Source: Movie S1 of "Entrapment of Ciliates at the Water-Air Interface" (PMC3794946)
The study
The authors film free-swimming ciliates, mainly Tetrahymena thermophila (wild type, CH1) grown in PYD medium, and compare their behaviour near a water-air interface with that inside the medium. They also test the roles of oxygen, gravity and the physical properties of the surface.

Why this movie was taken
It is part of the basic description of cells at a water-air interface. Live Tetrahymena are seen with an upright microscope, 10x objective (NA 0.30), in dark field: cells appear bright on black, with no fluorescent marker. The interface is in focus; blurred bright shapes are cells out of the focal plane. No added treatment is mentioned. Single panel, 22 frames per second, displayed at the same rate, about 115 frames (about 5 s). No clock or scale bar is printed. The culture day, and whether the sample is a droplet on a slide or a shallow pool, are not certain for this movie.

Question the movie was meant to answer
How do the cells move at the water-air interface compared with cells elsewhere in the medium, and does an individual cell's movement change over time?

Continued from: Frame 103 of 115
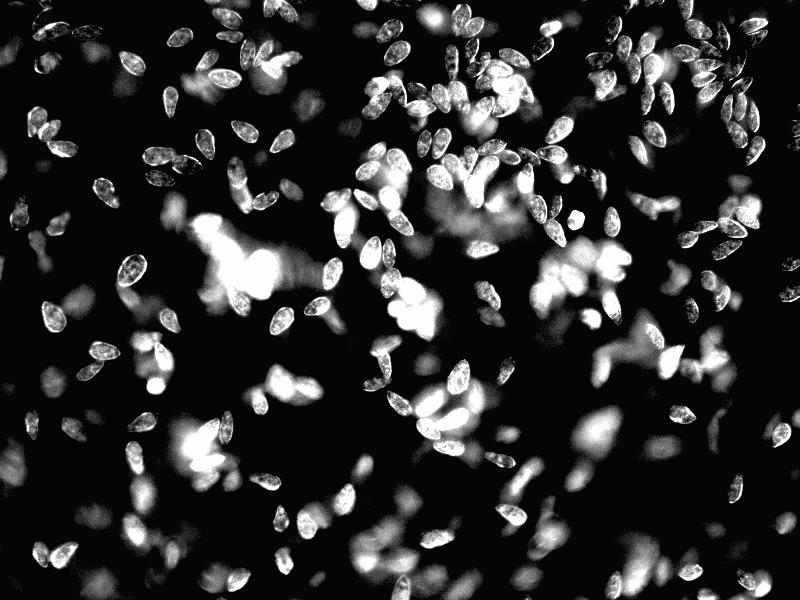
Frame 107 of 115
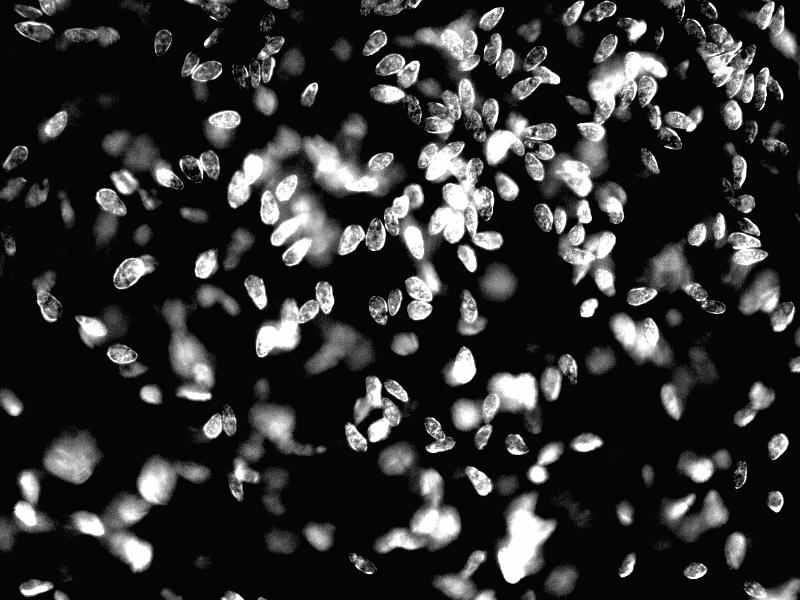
Side by side at the interface, slow *Tetrahymena* slide past one another in opposite directions, so each must be driven by its own cilia. Over roughly 0.3 s (the recording skips about three frames here), in a row of three, the two neighbours on one side creep about half and one body length one way. The third shifts about half a length the other way while pivoting clockwise by some 30 degrees. No shared current would readily do this.

Most other slow cells I can follow here, five of them, pivot counterclockwise by roughly 20 to 30 degrees while advancing a third to one length. That prevalence would fit the fixed handedness of the ciliary stroke, unmasked when the surface prevents even rolling. Clockwise cells, here and earlier, show that the bias is not absolute; neighbours or a different tilt against the air may override it.

Two of the five close from a near end-to-end approach into a staggered pair, as the faster one catches the slower. The large resident remains nearly fixed.

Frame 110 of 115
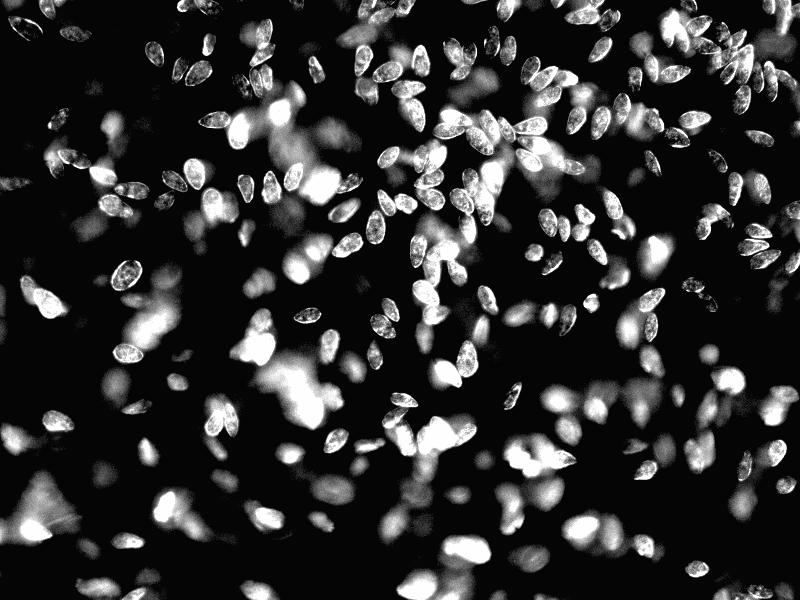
*Tetrahymena* can come up beside a resident at the surface without braking. A cell that begins as a blur sharpens and meets a slow cell, covering nearly a body length in the first step and just under half a length in each of the next two. The recording skips about one frame in that first step, so the pace is in fact nearly even, about nine body lengths per second, as in free swimming. Neither arrival in focus nor closeness to a neighbour is therefore enough to stop a cell at once. It may still run a little deeper than the resident, with a full water layer around its cilia, but the gap to the air cannot be seen.

Residents keep steering independently. One small cell pivots clockwise by about 40 degrees almost in place, while the neighbour it was touching swims off about one and a half lengths. It turns on alone, so continued contact is not needed for clockwise pivoting. Two others, including the larger member of a close pair, turn counterclockwise by about 25 to 30 degrees while advancing half a length or less. The large resident barely moves.

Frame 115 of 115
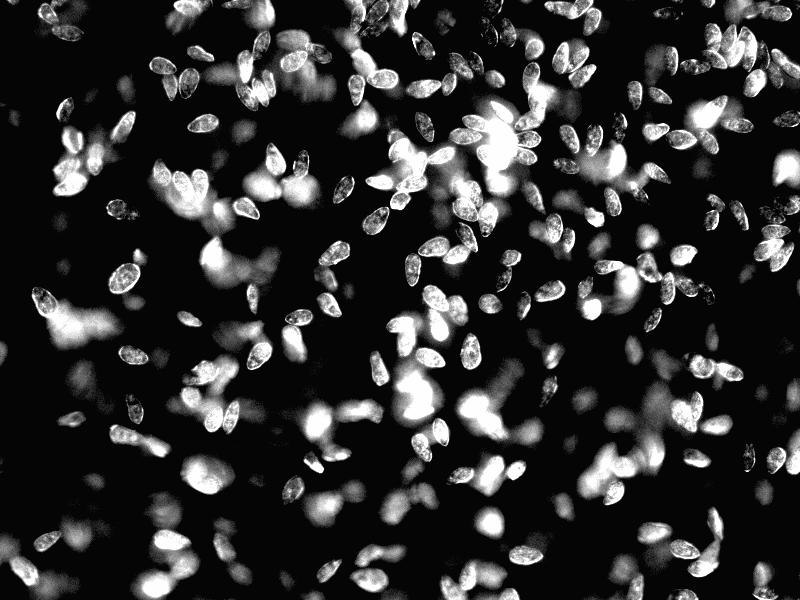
At the end of the movie, *Tetrahymena* in the surface layer still steer far more than they advance. Over about 0.23 s, one cell pivots smoothly counterclockwise by some 55 degrees while shifting about 0.6 of a length. Its neighbour moves nearly a full length the opposite way, almost straight, so each is driven by its own cilia. A large cell with open space around it turns clockwise by about 30 degrees almost in place. Contact therefore cannot explain every clockwise turn, and tilt against the air or differences in stroke remain possible.

Two blurred cells sharpen nearby. One curves counterclockwise round the end of a slow cell; its pace rises and then falls back to where it began, near 0.3 of a length per frame, so it shows no lasting brake. The other keeps its pace, and the arrival that met a slow resident just before slides on past it, in focus and undiminished. The large, nearly fixed resident has meanwhile swung slowly clockwise by about 90 degrees over the last 3.5 s, so even it is not wholly inert, unless flow turns it. Together this suggests that the surface acts cell by cell, probably through how closely the cilia approach the air.

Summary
Tetrahymena* swims by coordinated, oblique ciliary strokes that normally roll the cell as it advances. In this movie of just over 5 s, many cells in the interface layer instead creep and turn in its plane. One large cell circles counterclockwise from the start, closing a loop about 1.3 body lengths wide in 2.3 s (frames 1-51), and turns on for about 2.9 s in all (frame 64). Unequal thrust near the air is the probable cause, although cilia and gap are not resolved; on solid walls, related ciliates turn and slide because cilia touching the wall stall (PMC6284593). Near-straight swimmers share the layer, one at about 400 µm/s if cells are 50 µm long (frames 76-83). Slow cells gather into a rosette by 1.8 s (frame 41), which opens by 2.3 s (frame 51) and splits by 2.5 s (frame 56), arguing against firm adhesion. Other cells sharpen or blur as they apparently enter or leave, so the population exchanges while a few residents barely advance. Neighbours moving or turning oppositely (frames 83-115) show self-propulsion, not a shared current. The recording skips about four frames between frames 103 and 108, so apparent bursts of speed there are not real.

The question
The movie answers the first part fairly well. Cells in sharpest focus move at a median of about 2.4 body lengths per second, roughly 120 µm/s, often pivoting or circling, whereas the most blurred cells that could be followed move at 6 or more, roughly 300 µm/s. The deeper figure rests on few cells and probably misses the fastest. The contrast is incomplete: about a fifth of the sharpest cells exceed 4 lengths per second, perhaps swimming just under the surface, and helices were not measured. Companion movies agree that cells hold their places far longer at another air interface than near a solid surface, though contrast and magnification differ. An individual can change: the large circling cell stops turning, pauses, then runs straight at more than twice its earlier pace (frames 64-76), although swimmers crossing beneath leave its identity at that moment likely, not certain. One arrival may slow beside a resident (frames 65-76), but others keep their pace (frames 51-56, 99-103 and 107-112), and five seconds is too short to show how long cells stay held.

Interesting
1. Counterclockwise turning prevails over the whole movie, by about two to one among clearly turning sharp cells and more strongly among the fastest turners, perhaps reflecting fixed ciliary handedness. Confidence is moderate: some tracks are fragments of the same cell, clockwise turns are common, and the image orientation is uncalibrated. Long tracks with known orientation, beneath air and against glass, would test it.

2. Turning and forward speed separate: one cell turned 65-70 degrees while advancing 0.6 of a length (frames 92-96), yet faster cells also curved. The surface may reduce net propulsion more than torque. I am confident of the pattern, much less of the mechanism. High-speed imaging of cilia, with side views of the water gap, could test it.

3. Reaching the focal layer does not by itself stop a cell: most arrivals followed here kept their pace, one sliding past a slow resident almost in contact (frames 107-112), whereas a long-term circler broke away. Capture and release may both depend on a very thin water gap to the air. Confidence is moderate for the behaviour and low for the cause; three-dimensional tracking at low and high density would separate gap from contact.

